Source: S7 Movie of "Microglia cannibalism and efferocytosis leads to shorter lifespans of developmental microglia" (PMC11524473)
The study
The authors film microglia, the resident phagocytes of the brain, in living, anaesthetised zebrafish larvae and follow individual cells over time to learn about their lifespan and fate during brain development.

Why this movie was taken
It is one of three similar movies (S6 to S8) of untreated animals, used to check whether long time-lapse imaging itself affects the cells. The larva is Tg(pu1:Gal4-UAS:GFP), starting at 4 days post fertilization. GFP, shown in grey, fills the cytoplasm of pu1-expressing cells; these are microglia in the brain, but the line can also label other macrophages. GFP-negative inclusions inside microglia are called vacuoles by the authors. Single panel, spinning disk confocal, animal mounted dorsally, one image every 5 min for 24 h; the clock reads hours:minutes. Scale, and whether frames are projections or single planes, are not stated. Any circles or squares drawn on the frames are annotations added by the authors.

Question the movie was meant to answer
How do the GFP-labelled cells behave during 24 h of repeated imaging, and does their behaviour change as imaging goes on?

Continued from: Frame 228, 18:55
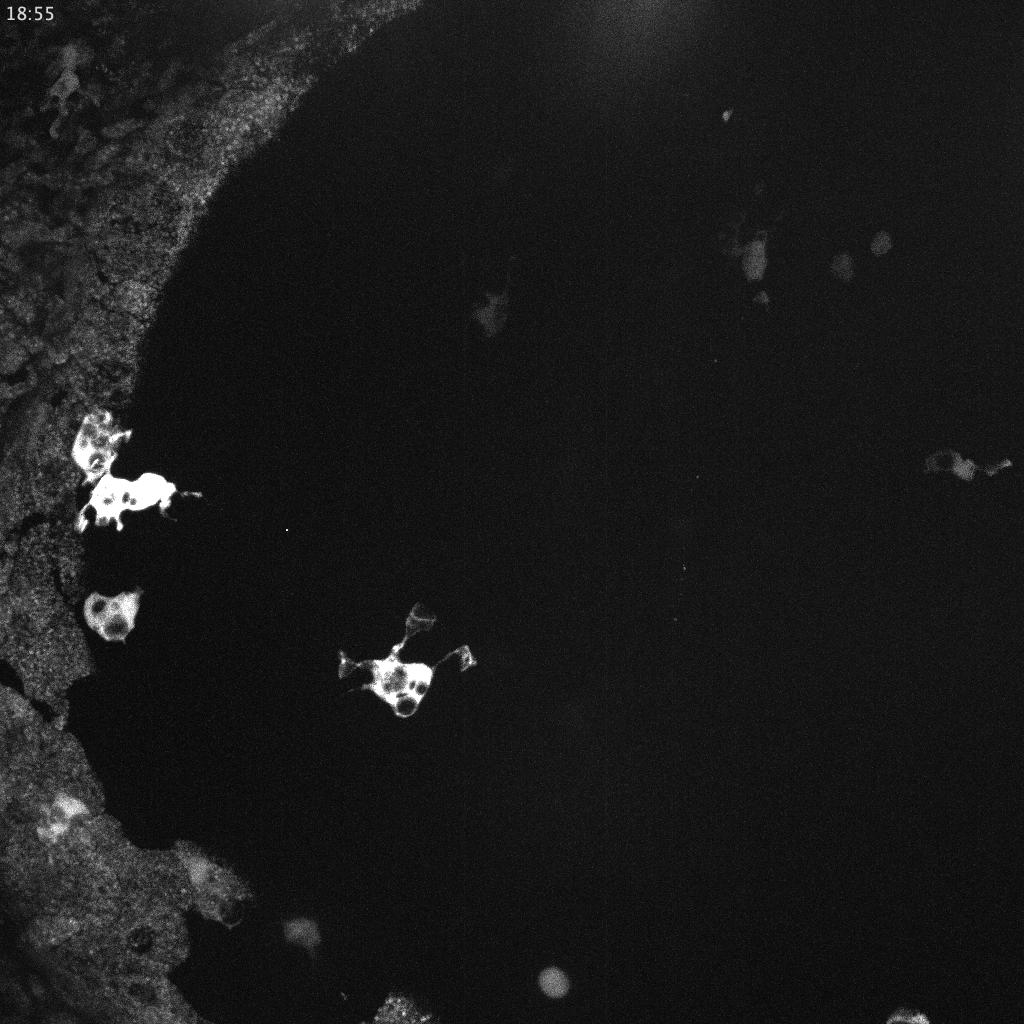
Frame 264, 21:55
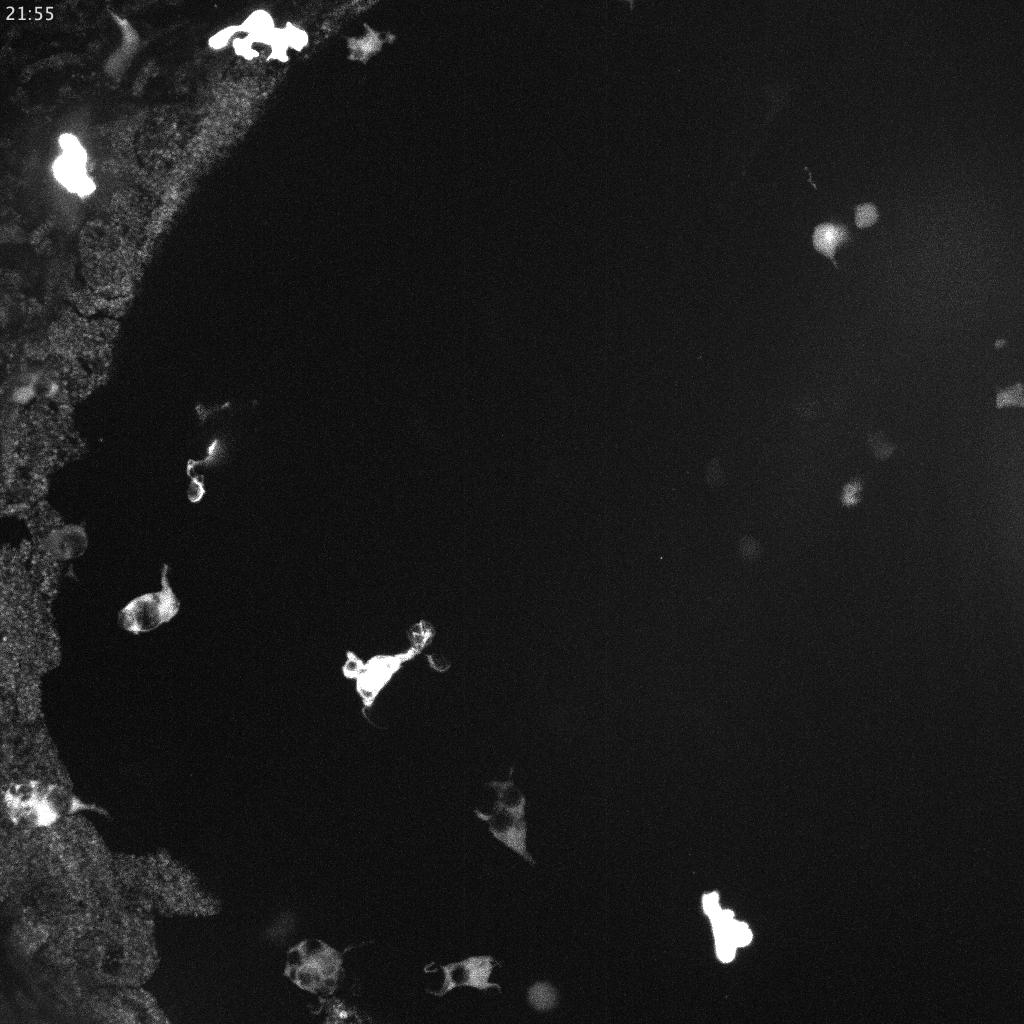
Microglia keep cycling between compact, cargo-handling shapes and branched searching ones late in the recording. The cargo-bearing central cell gathers a cluster of vacuoles by 20:25, with a ring-tipped arm still out, then pulls in to a compact body by 20:55. By 21:55 it has again extended an arm with a ring-like tip, while few vacuoles remain obvious in its body. Digestion could explain this, but so could rotation or a shift in focus. A neighbour nearer the border becomes a smooth ball by 20:55, then regrows a process and shows vacuoles, another reversible rounding.

The touching border cells look like one mass at 19:25. By 19:55 a bright cell stands clear, with a dimmer one in the edge tissue, so overlap is likelier than engulfment. The bright cell then shows only patches and ring-tipped ends around a soft glow; these nearly vanish at 21:25 and partly return. Moving ring tips beside a blurred body favour a living cell crossing the focal plane over fragmentation.

The probable bar-shaped cell reappears full of vacuoles, supporting its earlier dimming as a depth change. Farther from the border, two smooth round bodies stay together without branching and one brightens strongly; they could be stalled blood cells or rounded macrophages. Branched microglia appear below, and very bright leukocyte-like cells pass through. After almost 22 hours, no general decline is evident.

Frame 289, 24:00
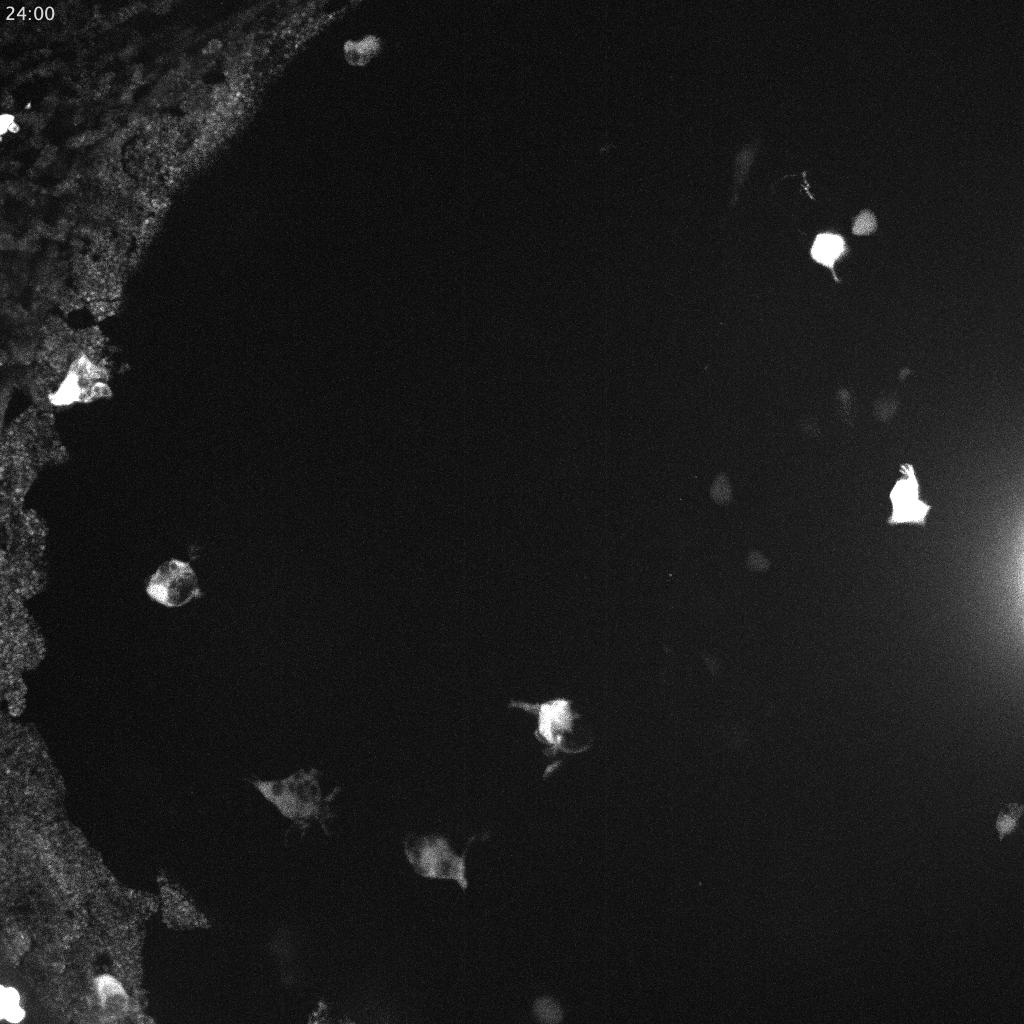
The microglia end the 24 h still cycling between searching and cargo handling, with no shared rounding or breakup. The cargo-bearing central cell stretches away from the border by 22:15, gathers around a large dark compartment by 22:35, and opens two long curved arms by 23:00, probably phagocytic cups. It then blurs together with a dim neighbour at about 23:20 to 23:30, and bright cells sharpen again near both places by 23:50. Two neighbours fading and returning together point to a local focus shift, so the cell with short arms there at 24:00 is most likely the same one.

Its border neighbour alternates between short processes and a vacuolated ball. The former bar-shaped cell probably crawls along the edge, ending with fewer obvious vacuoles. Farther up, a very bright leukocyte-like cell overlaps a vacuole-rich border cell at 23:40 and is gone by 24:00, leaving that cell intact.

The border cell's patches vanish by 22:35 and stay gone; focus loss remains likely, but I cannot exclude breakup. The round pair stays in place, the brighter body with a short tail, so not every labelled cell is active. Overall, repeated imaging causes no evident decline in the motility of in-focus microglia, though subtler stress could go unseen.

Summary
Microglia search brain tissue with actin-driven arms, engulf dying cells and debris, and digest them in phagosomes, which show here as GFP-negative vacuoles. From 00:00 to 07:00 the cells sample with cup-tipped arms, switch between branched and compact shapes, and crawl along the brain border, carrying vacuoles with them. Near the centre, a smooth rounded body, bridged to a vacuole-bearing neighbour, becomes a ball, and the authors mark it dead at 07:40. The neighbour probably pulls off as a separate branched microglia. Farther out, a body marked dead at 06:45 and another round body gain a GFP rim as microglia take them up at 08:05 to 08:20. A microglia holds the central ball with arms (08:30), wraps it partly (09:15 to 09:55), and a thick shell closes at 10:20 to 10:30 as the inclusion-crowded microglia joins. By 13:45 a dimmer compartment lies inside one spindle-shaped microglia, and the other separates by 14:05. The cargo-bearing cell rounds up, seems to split or shrink its compartment, regrows arms by 16:25 and samples again by 18:55. Cells still round up, branch and carry vacuoles through 24:00, while bright leukocyte-like cells pass by.

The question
Partly answered. GFP-labelled cells move, reshape, apparently engulf and handle vacuoles early, in the middle and late, and rounding of microglia usually reverses. Between 5-min frames, 55 to 63 percent of the bright area is replaced through the first 22 h, with no downward trend, although passing blood cells contribute. The authors' circles and squares (before and after death, by their key for S6 and S8) score two deaths here, at 06:45 and 07:40. All their marks in S6 and S8 also fall in the first ten hours, so scored deaths do not rise with imaging.

However, in-focus GFP objects fall from about 51 to 19 per frame. About a quarter to a third are branched at both ends, and the dim tissue in view shrinks by more than half, so tissue leaving the focal plane probably explains much of the loss. Late deaths could therefore be missed. Some round bodies persist, and at least one unmarked body may rupture at 13:30. One animal without a less-imaged comparison cannot rule out subtle stress.

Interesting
1. A microglia probably eats another. The ball widened by roughly a fifth from 06:10 to 08:10 while its GFP thinned by about a fifth, and it did not fragment before wrapping. That fits swelling, and microglial deaths at this stage are reported as mostly necroptotic [PMC11527359], yet it stayed whole. Another round body turned from a sharp sphere to haze within 5 min at 13:30, as in rupture. Confidence is high for engulfment of a GFP-positive cell, moderate that it was a microglia, low for death mode. Test with two-colour microglia, a membrane-integrity dye, necroptosis inhibitors and z-stacks.

2. Two microglia gather on one target, then part (10:15 to 14:05). The first alone did not keep the ball covered, and the shell closed as the second arrived, so they may cooperate, compete or share cargo. Confidence is high for close association, low for sharing. Mosaic labelling of each phagocyte with a third-colour target would follow the cargo.

3. Vessel-associated signal fades: tubes are plentiful at 05:00, sparse at 08:30, briefly bright again at 09:25 to 09:35 and absent at 13:45. The return argues that some flow continued, so focus drift is likely, but slowed circulation could still stress microglia. Confidence in a circulatory cause is low. Test with a vessel reporter and blood-flow measurements in continuously and intermittently imaged siblings.

